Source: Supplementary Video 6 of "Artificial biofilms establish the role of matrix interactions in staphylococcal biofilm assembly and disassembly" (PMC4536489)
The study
The authors ask how physical interactions between bacterial cells, matrix polymers and the surrounding medium, including its pH, relate to the structure and mechanics of Staphylococcus epidermidis biofilms. They compare natural biofilms with mixtures of planktonic cells and chitosan, and track individual cells by confocal microscopy.

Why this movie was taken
It is the control, with no pH adjustment, for natural biofilms whose medium was changed to another pH. It shows an S. epidermidis RP62A biofilm grown for 18 hours at 37 °C and 60 RPM in a chambered coverglass, in tryptic soy broth with 1% glucose; its pH is 5.0. Green is the nucleic acid stain Syto9, marking the bacteria; the matrix is not labelled. Single panel, one optical plane, 100x oil objective, field about 31 x 31 µm. The methods give time series of 150 images at 15 frames per second (about 10 s); no clock is printed, and the file appears to contain repeated frames. Scale bar 5 µm.

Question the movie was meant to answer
How much, if at all, do individual cells in the untreated biofilm move during the recording?

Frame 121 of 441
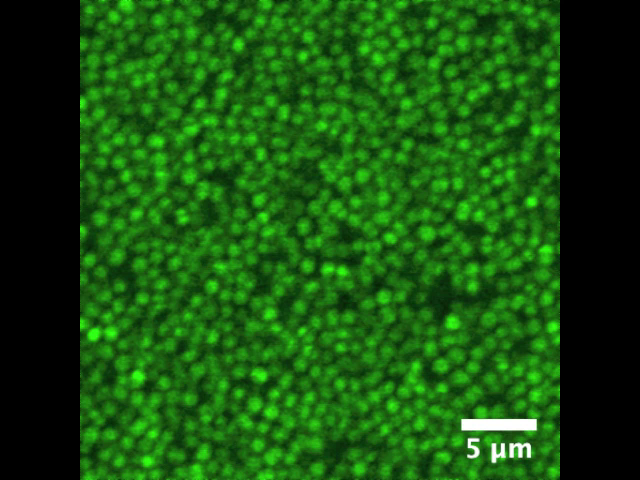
This is a mature biofilm of Staphylococcus epidermidis, a non-motile coccus without flagella, so any movement of its cells must come from thermal agitation, flow, or deformation or growth of the community. In RP62A the cells are known to be held together largely by PIA, a partly deacetylated poly-N-acetylglucosamine, along with proteins and extracellular DNA. PIA's free amines gain or lose positive charge with pH, which could change how it binds cells and itself. The pH of 5.0 probably reflects acids the bacteria made from the added glucose.

This control asks how firmly the unaltered community holds its members. A free coccus this size in water would diffuse about a micrometre in a second, so even a short recording should separate caged cells from loose ones.

Here the Syto9-stained cocci, roughly 0.8–1 µm across, crowd the plane about a cell diameter apart with no long-range order. Some adjacent pairs may be recent divisions still attached. Dimmer cells probably lie partly above or below the plane, suggesting a multilayered community. The unstained gaps, up to about 2 µm wide, could hold matrix, fluid or both. Such packing would restrict movement, but one frame cannot show whether the cells are fixed or jostling.

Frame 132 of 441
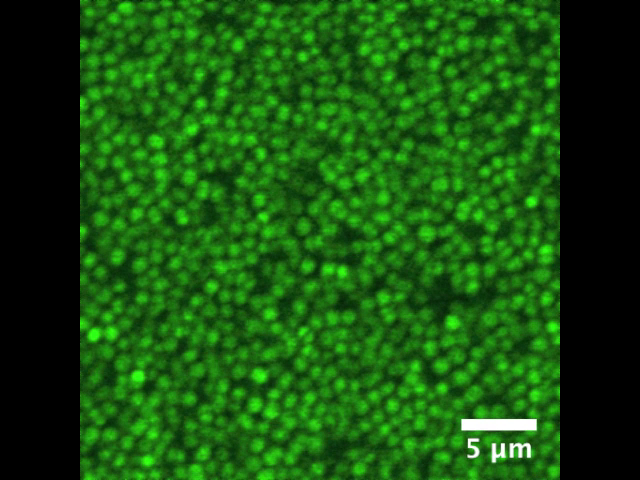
The biofilm holds its cocci in place over this interval. The brightest Syto9-stained cells, including several adjacent pairs, keep their positions and neighbours to within roughly 0.1 µm, and no coccus visibly crosses the unstained gaps, which keep their outlines. About a third of a second has passed, time for a free coccus in water to wander nearly a cell diameter. The cells are therefore caged, at least at this timescale, probably by crowding and by matrix attachments together; this control cannot separate the two.

The cage shows no measurable give. The position of a typical coccus differs by only about 0.03 µm from one image to another, and that is no larger across the interval than between successive images, so it need not be jostling. Individual cells, including those beside gaps, vary in brightness by a few per cent without a sustained fade, as image noise would produce. The lack of any shared drift argues against appreciable flow or bulk deformation here.

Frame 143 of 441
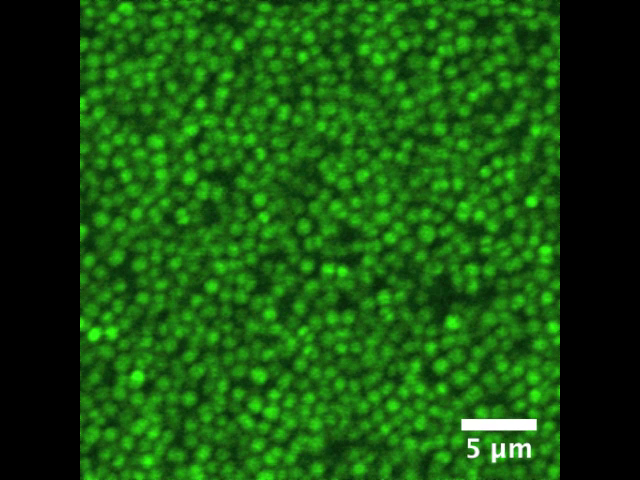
The biofilm goes on holding its cocci in the same arrangement, so the main finding is that displacement does not build up with time. About 0.7 seconds has passed since the first note, yet the brightest Syto9-stained cells still sit within about 0.1 µm of their places, and the gaps have neither closed nor been entered. A freely diffusing cell would drift farther the longer it was watched. Here a typical coccus is hardly farther from its place after two thirds of a second than after one fifteenth, so elastic confinement is likelier than mere slowing.

Adjacent cells also keep their orientation. The bright central pair and the pair beside the central gap hold the same axes, whereas a free doublet in water should turn by tens of degrees in this time. Contacts with neighbours or matrix therefore probably resist rotation as well. Small brightness changes persist, but they behave like frame-to-frame flicker, so they give no support to cells rocking out of the plane.

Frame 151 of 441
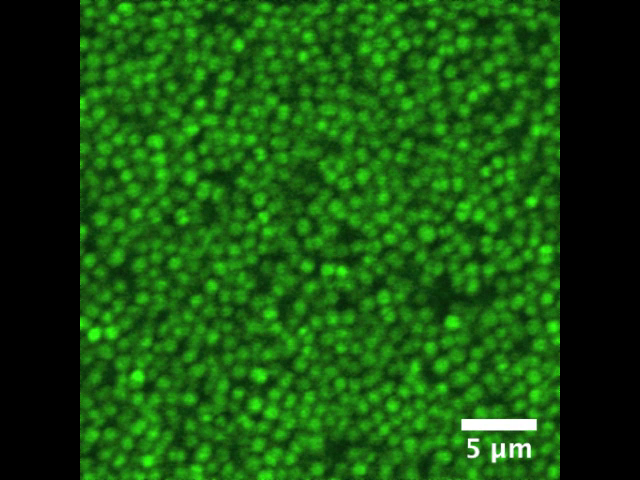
The biofilm shows no resolvable rearrangement over this further quarter second. The Syto9-stained cocci keep their neighbours, the bright central pair keeps its axis, and the small brightness changes come and go like flicker.

The cells bordering unstained gaps are the most informative. The bright coccus beside the large gap, and those lining the smaller gaps below the central pair, have open-looking space on one side yet do not move into it. Crowding within the plane alone would not hold them there, so they are probably tethered by matrix polymer, attached to cells above or below, or facing gaps filled with unlabelled matrix.

Staying put for about one second does not by itself prove elastic confinement, because very viscous surroundings would also slow the cells. Taken over several hundred cocci, however, the spread of positions has grown so little that the surroundings would have to be thousands of times thicker than water, and a longer record would test that further.

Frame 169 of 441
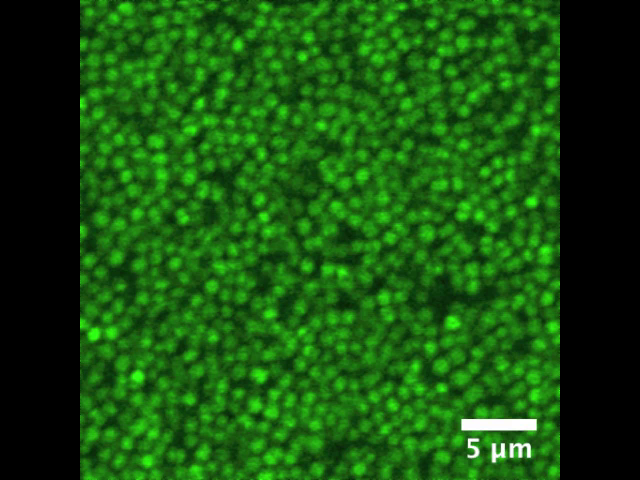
The biofilm still keeps every coccus I can follow in its place, now about 1.5 seconds after the first note. The pair near the centre keeps its position and axis, although both cells look about 5 per cent dimmer at the end, and the coccus beside the large gap stays at its edge. That dimming appears only in the last image, so it is probably flicker and not a cell leaving the plane.

This stillness does not require a stiff matrix. Each coccus scatters by only about 0.02 µm along either axis, noise included, and a rough thermal estimate suggests that an elastic network of about a pascal would hold cells this size that closely. That is a lower limit: at several pascals, thermal jostling would be around ten nanometres, too small to see here. Growth could not show either: staphylococci take tens of minutes or longer to divide, so the fixed arrangement reports mechanical holding and says nothing about whether the cells are metabolically active.

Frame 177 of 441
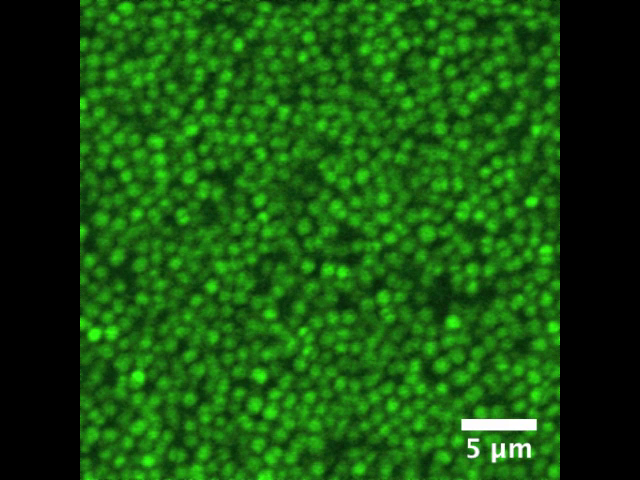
The biofilm still holds its cocci where they were, now about 1.7 seconds after the first note. The central pair is bright again at the same position and axis, so its earlier dimming was flicker, and neither cell left the plane. The coccus beside the large gap also stays at its edge.

One small feature is worth treating cautiously. Just below the bright coccus between the central and large gaps, a dimmer body consists of two unequal lobes about 0.5 µm apart with a darker line between them, clearest at the end. Images from the first second taken together already show the same two lobes, so the line is fixed structure seen more or less clearly through noise. Because Syto9 marks nucleic acid, the line could lie between the nucleoids of a dividing cell or between daughters not yet separated, or the lobes could be two cells overlapping in depth. Septum formation takes minutes, and the body neither lengthens nor pushes its neighbours apart, so I would not count this as a division under way here.

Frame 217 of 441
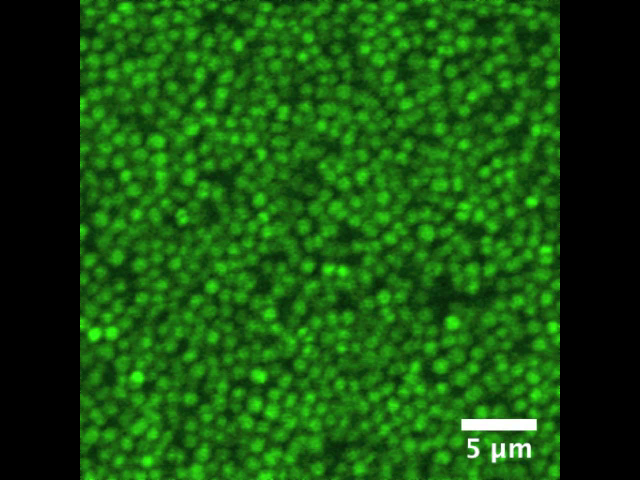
The biofilm still holds its cocci in place over this longer interval of about 1.3 seconds. The central pair keeps its axis, and the bright coccus beside the large gap stays at its edge. Three seconds have passed since the first note, and the spread of cell positions has grown by no more than about 0.02 µm. If viscosity alone were slowing the cells, their surroundings would now need to be roughly ten thousand times thicker than water, so elastic holding by matrix and contacts is more plausible, though still not proven.

The dark line across the dim body below the bright coccus is fainter in the last image, but the body keeps its two lobes in the same places, so the daughters or overlapping cells have not rejoined or moved. Cells in the lower part of the field look grainier at the end without losing brightness overall or leaving their neighbours, so this is noise in one image and no sign of rearrangement.

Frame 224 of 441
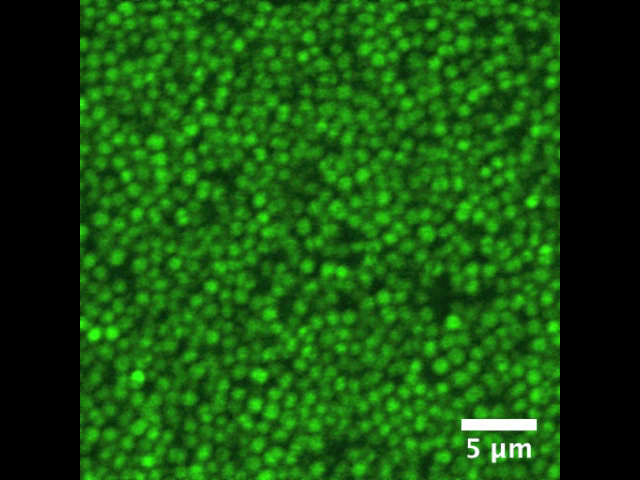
The biofilm holds its arrangement over this further fifth of a second, with no coccus changing neighbours or entering a gap. The central pair looks slightly dimmer and less distinct at the end but keeps its spacing and axis, and the coccus beside the large gap stays at its edge. Any offsets are below about 0.1 µm and do not build up in one direction, so they could be line-scan jitter as easily as thermal jostling.

The acidic medium may contribute to this holding. In other work the positive charge of partly deacetylated PIA lets it bind the negatively charged staphylococcal surface (PMC9868172). Glucosamine amines lose their charge at around pH 6.5–7 in related polymers such as chitosan, so at pH 5.0 the deacetylated parts of PIA should be mostly positive and could bind wall teichoic acids or extracellular DNA. That this acts here is a guess: the movie shows only that cells stay put at pH 5.0, and testing the role of charge needs the pH-shifted biofilms.

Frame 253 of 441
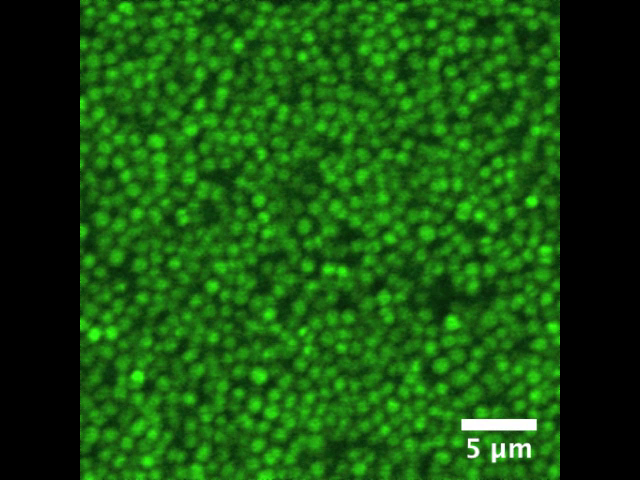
The biofilm still holds its cocci in the plane over this further 0.9 seconds. The central pair keeps its spacing and axis, and the coccus beside the large gap has not left its edge. In-plane offsets stay below about 0.1 µm in most cells and do not grow.

Dimmer cells between the central pair and the large gap look sharper in some images and less distinct in others, but the changes are a few per cent, leave no trace in the next images and are no larger than elsewhere. They therefore look like image noise and give no evidence of axial motion, although a single plane shows movement along the axis less directly than movement sideways.

No mobile minority appears either. *S. epidermidis* biofilms can shed cells, helped in other work by surfactant peptides called phenol-soluble modulins (PMC4244807), but here no coccus visibly detaches or travels through a gap. These few seconds cannot exclude slower shedding or release at the biofilm's outer surface.

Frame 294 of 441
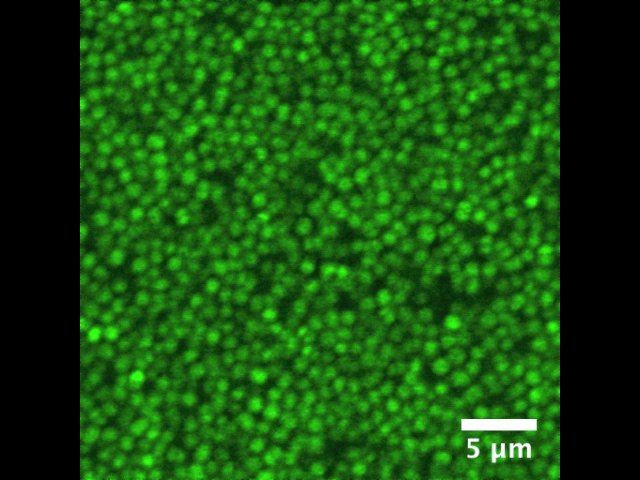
The biofilm keeps its cocci in place for about another 1.3 seconds, and it also keeps its overall dimensions. Bright cells near opposite sides of the field, about 29 µm apart, hold their separation to within roughly 0.1 µm, and so do cells near the top and bottom. Across all the cocci together, in-plane stretching or shrinkage is below about a tenth of a per cent, so the matrix is neither visibly swelling nor contracting sideways.

That is what a polymer network settled with its medium should do. Charged gels generally swell or shrink when pH changes their charge, so this steadiness gives a baseline for the pH-shifted biofilms, though swelling perpendicular to this plane would be missed.

The left cell of the central pair looks slightly smeared at the end, but its brightness, its centre and the pair's axis are within their usual image-to-image scatter. The coccus beside the large gap stays put, and no neighbour enters the opening.

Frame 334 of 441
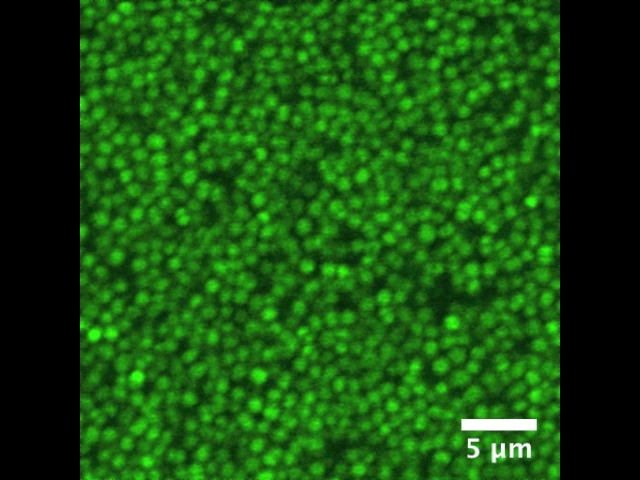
The biofilm still shows no rearrangement over this further 1.3 seconds, now about 6.7 seconds after the first note. The central pair is again clearly two cells on the same axis. The lobed cluster beside the small gap to its upper left also keeps its lobes pointing the same way.

The persistence of the bright cocci also limits vertical movement. A free coccus in water would wander a couple of micrometres along the optical axis in this time, enough to leave focus, yet the bright cells I follow remain in the plane. These cells are therefore held vertically too, to within roughly half a micrometre or better.

Dimmer cells above the centre look fainter or sharper from image to image, but they vary no more than the rest of the field, about 2.5 per cent, and the changes do not carry over from one image to the next. Noise explains that without axial rocking.

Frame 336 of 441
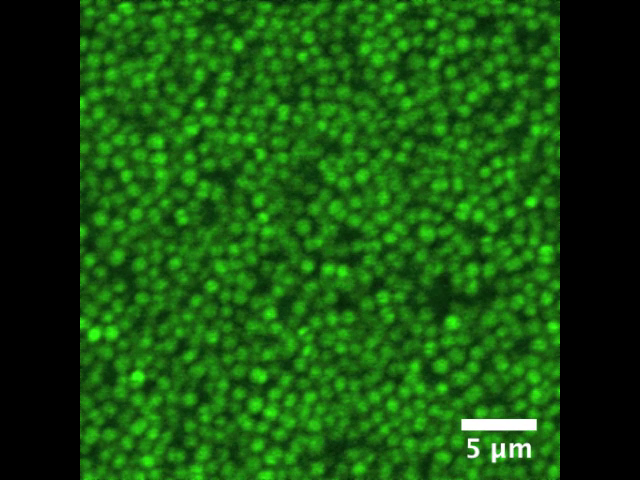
The biofilm shows no rearrangement over this very short interval, about 0.07 seconds, the step from one recorded image to the next. A free coccus in water would still wander a few tenths of a micrometre in that time, yet the central pair, the bright coccus beside the large gap and their neighbours keep their places to within about 0.1 µm.

The comparison is mainly useful as a noise floor. A typical coccus differs by about 0.03–0.04 µm between these two images, as much as it did over seconds, so 0.1 µm is an upper limit on cell motion and need not be real jostling.

A coccus just below and to the left of the one beside the large gap now has a dark line across it that was absent in the preceding image. A septum cannot form this fast, and the line runs along the image rows, so scan noise is likely. This differs from the two-lobed body described earlier, whose dividing line lies in the same place over many images.

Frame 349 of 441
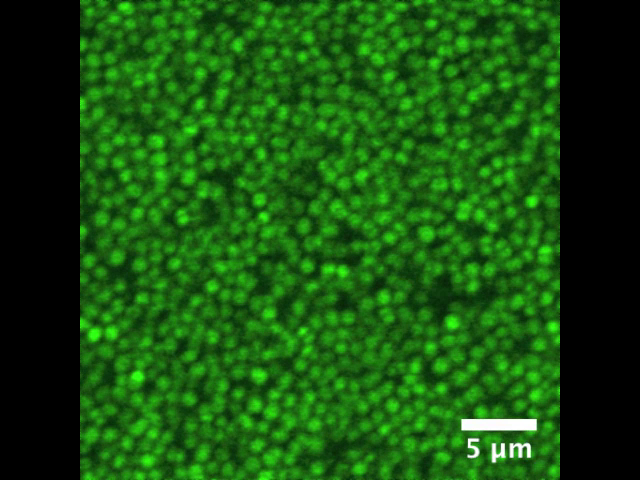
The biofilm shows no rearrangement over this further 0.4 seconds. The central pair keeps its spacing and axis, the coccus beside the large gap stays at its edge, and changes in sharpness elsewhere come and go without neighbours shifting.

The small, irregular bright bodies below and to the left of the central pair add a little. They look narrower than a whole coccus, so they are probably the edges of cells lying mostly above or below the plane, though small or damaged cells are possible. Their visible outlines should be sensitive to axial motion, yet they recur in the same places despite flicker, which suggests that partly out-of-plane cells are held too.

In dense suspensions without bonds, particles can stay caged by neighbours and occasionally hop. No hop is visible here, but the recording is too short to separate such crowding from lasting matrix bonds.

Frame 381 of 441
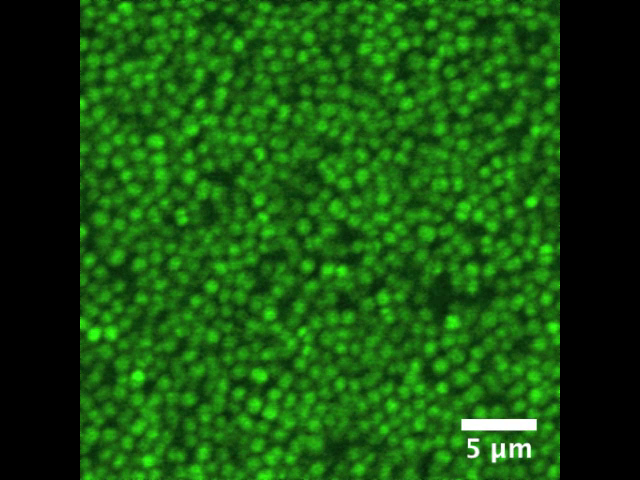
The biofilm again holds its cocci in place over about one second, bringing the time since the first note to about eight seconds. In the area above the centre, a curved cluster of several cocci around a dimmer middle keeps the same members in the same order. A loose, fluid pocket should let such cells exchange neighbours or drift into the middle, so this is a held group, and its cells are no less steady in position or brightness than cells elsewhere. Holding therefore appears similar across the field, with no locally softened region large enough to free cells, although small differences in stiffness would not show.

The lower cell of the pair left of this area stays beside its partner and has dimmed by no more than the few per cent by which any cell varies, so it has not detached.

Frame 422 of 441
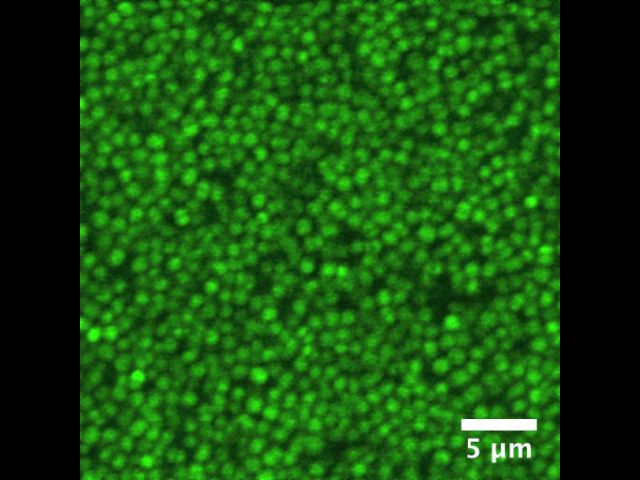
The biofilm still holds its cocci in place over about another 1.3 seconds, bringing the time since the first note to roughly nine and a half seconds. The central pair, the coccus beside the large gap and the curved cluster above the centre keep their positions and neighbours to within about 0.1 µm. A faint curved streak to the upper left of the central pair looks clearer in some images than in others, but it has lain in the same place since the start, so it is probably a row of cells mostly out of the plane and not a cell sliding past its neighbours.

The gaps also stay dark as well as empty of cells. Syto9 can bind extracellular DNA, so dense DNA in them might be expected to glow. Its absence tentatively favours fluid or an unstained polymer such as PIA there, although dilute strands would be lost beside the bright cocci. DNA at contacts between cells also cannot be excluded, so the movie shows that the cells are held but does not identify what holds them.

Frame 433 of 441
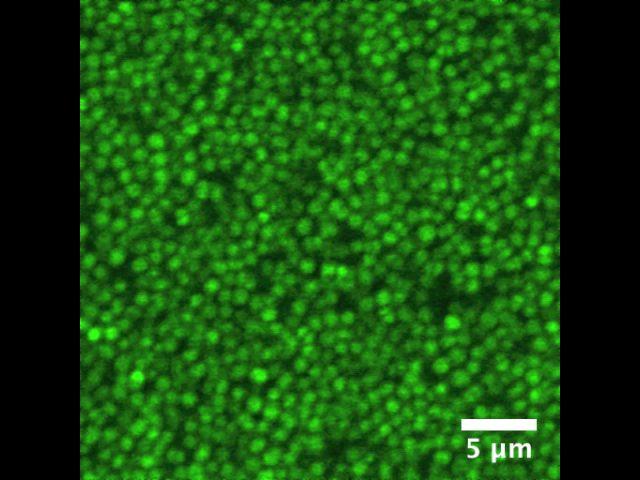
The biofilm still holds its cocci in place over roughly another third of a second. The central pair, the bright coccus beside the large gap and the small irregular bodies between them keep their places and neighbours. In answer to the movie's question, over nearly ten seconds the cells I can follow have moved no more than about 0.1 µm, and once image noise is averaged out a typical coccus has shifted by only about 0.02 µm, most of it shared by the whole field.

The dim body below the bright coccus between the central and large gaps again shows a dark line, in several successive images. The line lies in the same place as before, between the same two unequal lobes, so it is fixed structure such as a division plane or two cells overlapping in depth, seen more or less clearly through noise. The lobes keep their separation, so nothing suggests that daughters are parting or that a cell is working loose.

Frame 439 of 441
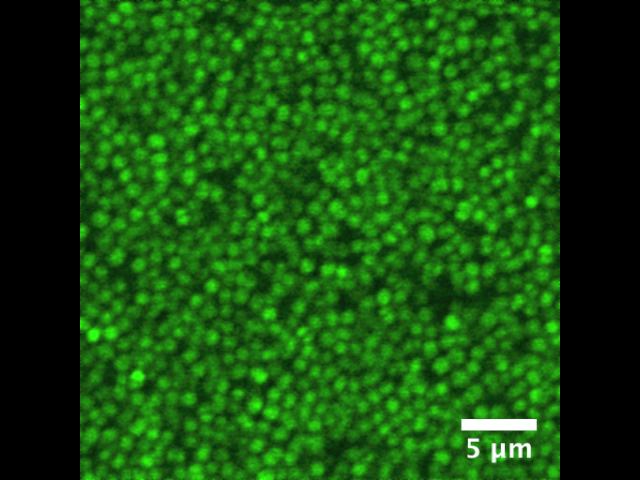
The biofilm still holds its cocci in place over this last fifth of a second, and no cell enters a gap or swaps neighbours. The right cell of the central pair appears slightly lower in some images and level again in others, but the pair's axis has varied by only about a degree from image to image, with no trend and no memory. That is what noise would give, so it is no evidence of rocking or rotation.

The dim body below the bright coccus keeps its two lobes to the end, although the line between them is clearer in some images than in others. Whether they are halves of a dividing cell or two overlapping cells stays open.

Because staphylococci have no motility to reposition themselves, this holding probably keeps daughters near where they were born unless growth pushes them apart, so neighbours may often be close kin. For the study, the untreated biofilm at pH 5.0 gives a baseline: cell motion well above 0.1 µm after a pH change would suggest weakened holding, provided flow is excluded.

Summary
This Staphylococcus epidermidis biofilm is a crowded, apparently multilayered community of non-motile cocci, about 1 µm from neighbour to neighbour. In RP62A, PIA, proteins and extracellular DNA are known to help bind the cells, but none is labelled here. From frame 121 to frame 439, about 10 s, the cocci kept their places and neighbours. Once noise was averaged out, a typical cell had shifted by about 0.02 µm, most of it shared by the whole field, and none by as much as 0.1 µm, where a free coccus in water would wander several micrometres. The central pair kept its axis, the bright coccus beside the large gap stayed at its edge, and the gaps kept their outlines. No swelling, detachment or division was resolved. Brightness and sharpness varied by a few per cent without memory from image to image, as noise would. Crowding and matrix attachments probably hold the cells together, with elastic restraint likelier than viscosity alone, which would have to be tens of thousands of times that of water. Charge attraction between PIA and cell surfaces at pH 5.0 is a guess.

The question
The movie answers this clearly for sideways movement over seconds: individual cells show almost no movement. Frames 121, 169, 253, 349 and 439 show the same cocci with the same neighbours. Offsets between single images are mostly below 0.1 µm and do not accumulate. Successive images 334 and 336 differ by about as much, so real jostling may be smaller. The same measurements do find motion in companion movies: planktonic cells (Video 1) mostly lose their positions within ten seconds, and in the biofilm whose medium was raised to pH 7.3 (Video 7) displacement grows with time and brightness changes persist. Vertical movement is answered less directly: cells stay in the plane to within roughly half a micrometre, and their steady brightness gives no sign of rocking. Slower rearrangement, shedding at the outer surface and the cause of the holding cannot be judged.

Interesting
First, a few cocci, including the one beside the large gap, stay about one and a half times as bright as their neighbours from frame 121 to frame 439. They could hold more nucleic acid, have more permeable envelopes or lie better centred in the plane. I am confident of the difference but not the cause; z-stacks with propidium iodide and a DNA-content measurement would help separate these.

Second, cocci lining unstained gaps do not enter them and are no less steady than cells surrounded on all sides. Matrix may fill the gaps, or tethers and cells above or below may hold the bordering cells. I am confident they stay, unsure why. Labelled wheat germ agglutinin for PIA, tracer beads and Dispersin B, which cleaves PIA, would test this.

Third, a dim body below the bright coccus between the central and large gaps keeps two unequal lobes about 0.5 µm apart from the start of the recording to the end. It could be a coccus caught in division or two cells overlapping in depth. I am confident the lobes persist, not of what they are; a z-stack with a membrane or cell-wall stain would decide.

